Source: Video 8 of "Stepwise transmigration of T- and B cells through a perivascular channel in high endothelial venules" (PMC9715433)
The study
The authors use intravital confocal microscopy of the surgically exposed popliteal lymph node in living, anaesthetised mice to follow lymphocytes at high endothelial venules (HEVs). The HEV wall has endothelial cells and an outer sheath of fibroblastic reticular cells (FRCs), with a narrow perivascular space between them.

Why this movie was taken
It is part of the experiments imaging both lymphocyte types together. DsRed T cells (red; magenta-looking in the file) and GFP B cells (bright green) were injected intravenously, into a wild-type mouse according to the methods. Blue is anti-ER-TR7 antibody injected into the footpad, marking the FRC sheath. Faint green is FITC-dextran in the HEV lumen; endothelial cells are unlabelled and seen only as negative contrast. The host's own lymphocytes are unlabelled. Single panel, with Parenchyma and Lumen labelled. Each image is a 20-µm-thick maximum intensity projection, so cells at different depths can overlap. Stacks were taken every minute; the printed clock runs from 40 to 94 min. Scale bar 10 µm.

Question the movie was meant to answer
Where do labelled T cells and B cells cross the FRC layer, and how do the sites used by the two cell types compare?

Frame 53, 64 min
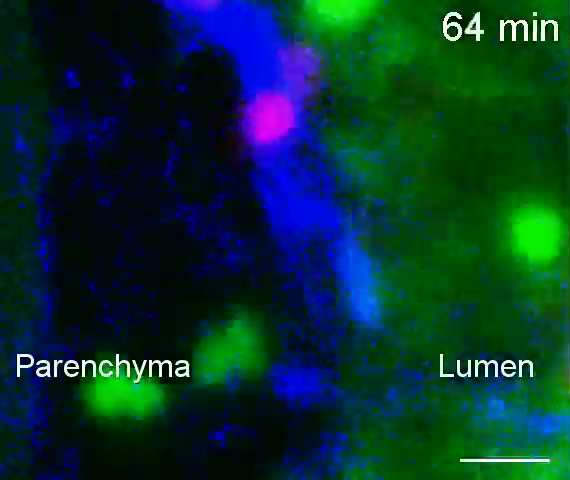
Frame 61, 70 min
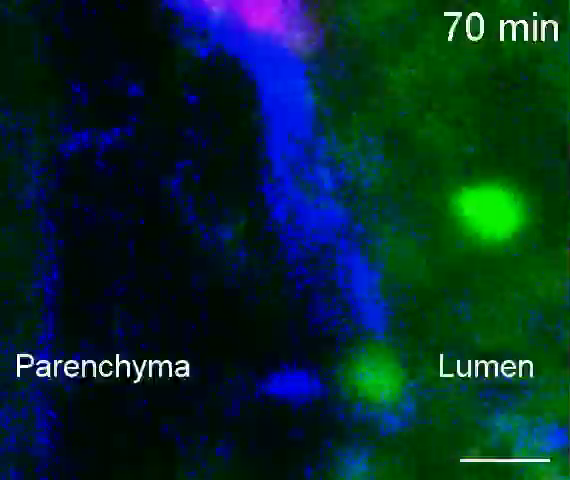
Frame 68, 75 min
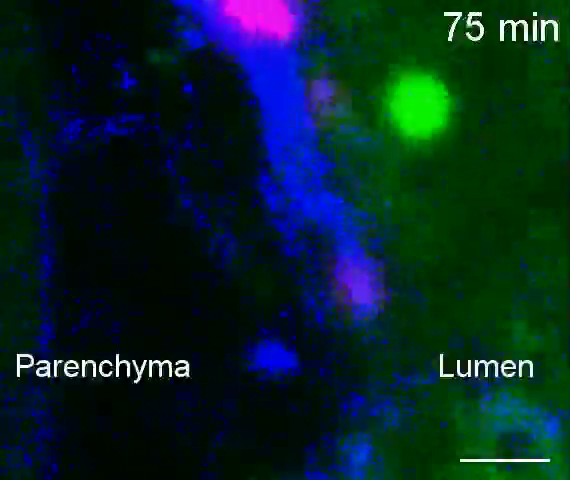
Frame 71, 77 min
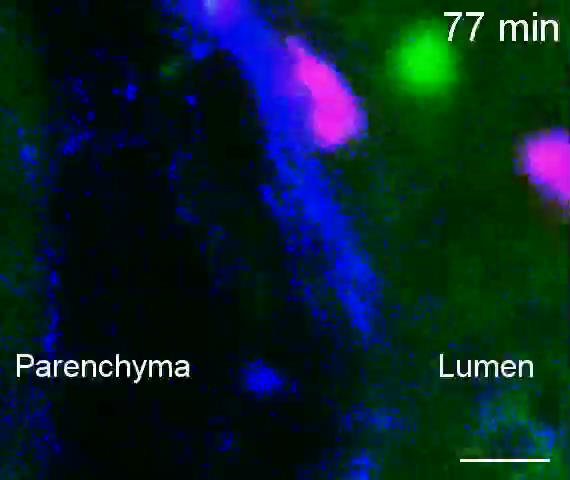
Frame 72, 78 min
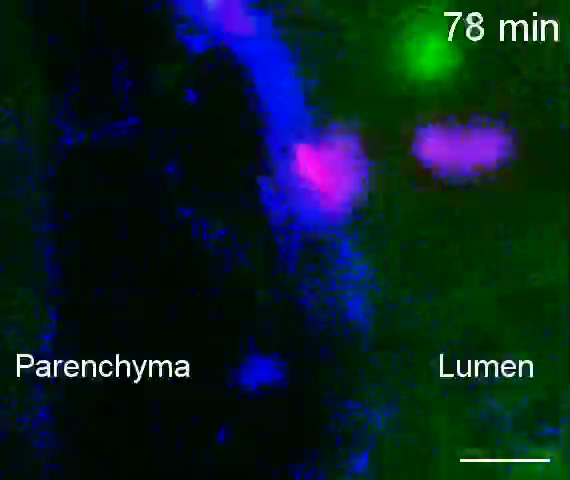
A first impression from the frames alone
An ER-TR7-labelled island detaches from the wall line and moves into the parenchyma while the sheath stays in place. Seen: a compact ER-TR7-bright patch stays within a few µm of the same place below the thin sheath from about 40 to 64 min. It then appears progressively further into the parenchyma. By eye against the scale bar, it moves roughly 6 µm between 78 and 80 min and about 15 µm in total by 92 min, and it looks like a short elongated strand at 86-87 min. The sheath's thin end and the far ER-TR7 strand do not shift with it, so whole-field drift does not explain it. The notes treated such patches as fixed sheath. Inference: it may be a motile cell carrying the injected antibody (macrophage or dendritic cell), a moving FRC process, or an oblique fibre whose visible part shifts with focus. If it is a cell, the FRC marker is not purely structural here and some 'sheath patches' may be phagocytes.

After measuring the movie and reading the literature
A wall-marker patch crawls off into tissue
In one movie, one small patch stained with the antibody meant to mark the fixed sheath of a lymph-node vessel moved about 15 micrometres into the tissue while a stained speck nearby stayed put, so it is probably a roaming cell, or part of one, carrying the injected antibody, although its identity was not tested.

In this intravital movie, blue marks matrix of the fibroblastic sheath around a lymph-node venule, labelled by antibody injected in the footpad. One isolated blue body lies just below the thin end of the sheath. The first reader said it leaves the wall line and enters the parenchyma. The pixels agree, for one body in one movie.

What could not be tested comes first. There is no z-stack, isotype antibody or myeloid marker for this movie, so neither depth nor identity is settled. The only available uptake test, blue signal inside CD11c-positive cells of Video 9, was negative against shifted controls.

I located the body in 53 of 55 one-minute time points. Against fixed landmarks it hovers from 45 to 64 min (net 2.4 µm, with excursions), creeps 4.6 µm by 78 min, then runs 8.7 µm between 78 and 81 min. It turns and ends 14.7 µm from its start. A tiny blue speck in the same parenchyma, treated identically, scatters by only 0.6 µm. Drift, spliced frames and colour spill therefore do not explain it. It was never wholly still, and "detaches" assumes an attachment the images do not show.

A compact body that pauses, runs, turns and briefly stretches behaves like a cell or a loaded part of one. I put this at 0.65, and a phagocyte or dendritic cell specifically at 0.4; both are inference. The main rival is an oblique fibre seen at changing depth. It should look like a line in a 20-µm projection, yet the body shrinks and dims late, the fixed speck also changes brightness, landmark matching weakens after about 85 min, and z-planes were chosen by hand. A moving fibroblast process lacks a visible stalk. Dragging by lymphocytes is possible beside T cell #2 at 86-87 min, but no labelled cell touches the body in the main run.

It repeats in 0 of 5 movies opened; four were only sampled, and Video 9 is a weak test.

Fig 4A prints the body at the boundary and later in the parenchyma without comment. The paper notes moving dendritic cells and advises caution with the antibody for another reason. The nearest other paper opened (PMC3365896) shows a macrophage marker carried by lymphocytes in suspension, but not acquired by migrating lymphocytes in its imaging. What remains new is one moving ER-TR7-labelled body. The practical lesson is limited: this blue patch is probably not fixed sheath, and the paper's hot-spot conclusion is not challenged.

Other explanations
1. Oblique fixed fibre sampled at changing depth: about 0.15. For: late shrinkage and dimming, punctum brightness changes, z-planes selected manually. Against: in a 20-µm maximum projection a fibre should look like a line; the body is compact, reverses direction, and the punctum stays in view at a fixed place. Only raw stacks can decide.
2. Moving FRC process or remodelling matrix: about 0.1. For: the stretch at 86-87 min. Against: no stalk to the sheath seen in the brightened crops; 3-4 µm/min is fast for stroma (established knowledge).
3. Passive push, or debris dragged by lymphocytes: about 0.08. For: contact with T cell #2 at 86-87 min. Against: the main run (78-81 min) has no labelled cell touching it; host lymphocytes are invisible, so this is not excluded.
4. Different objects at successive times: about 0.02. One-minute steps are at most 3.75 µm, about one body width, and only one such body was seen.
5. Whole-field drift, spliced frames, or DsRed/GFP bleed-through: rejected by measurement.
6. Autofluorescent macrophage: unlikely, little green and no red where measured.

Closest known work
PMC9715433 (opened, source): moving CD11c+ DCs on HEVs, and caution with the ER-TR7 antibody. Same tissue and label; no ER-TR7-positive moving object is described in the passages read.

PMC3365896 (opened in passages), the nearest other paper opened: anti-CD169 injected s.c. labels subcapsular sinus macrophages; lymphocytes carry macrophage blebs in cell suspensions and so pass for macrophages, but imaging of intact nodes did not show migrating lymphocytes acquiring the marker. Same: an injected or surface marker can sit on a cell it is not meant to mark. Different: antibody, site, and no moving labelled body; it argues mildly against transfer of marker to lymphocytes in vivo.

What is left as new: a single ER-TR7-labelled body moving away from an HEV sheath.

Abstract only: PMC4574315 (SIGN-R1+ macrophages capture gp120 from lymph); PMC6922347 (conduit network with perivascular sleeves); PMC7614509 (non-migratory tingible body macrophages with moving processes; a caution that the body could be a process of a sessile cell).

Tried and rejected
The first tracker was seeded at the wrong place and followed the sheath. A later multi-threshold tracker jumped to the sheath. Both tracks were discarded and the final one checked against the pictures. The far lower strand was rejected as a landmark because its match hit the search limit in early frames. V9 bulk detection of blue blobs gave 941 hits dominated by jitter and was replaced by registration, tracking and display. The V9 test for ER-TR7 inside CD11c+ cells was negative against shifted-mask controls. Six literature searches returned no title or abstract opening on motile ER-TR7-labelled bodies.

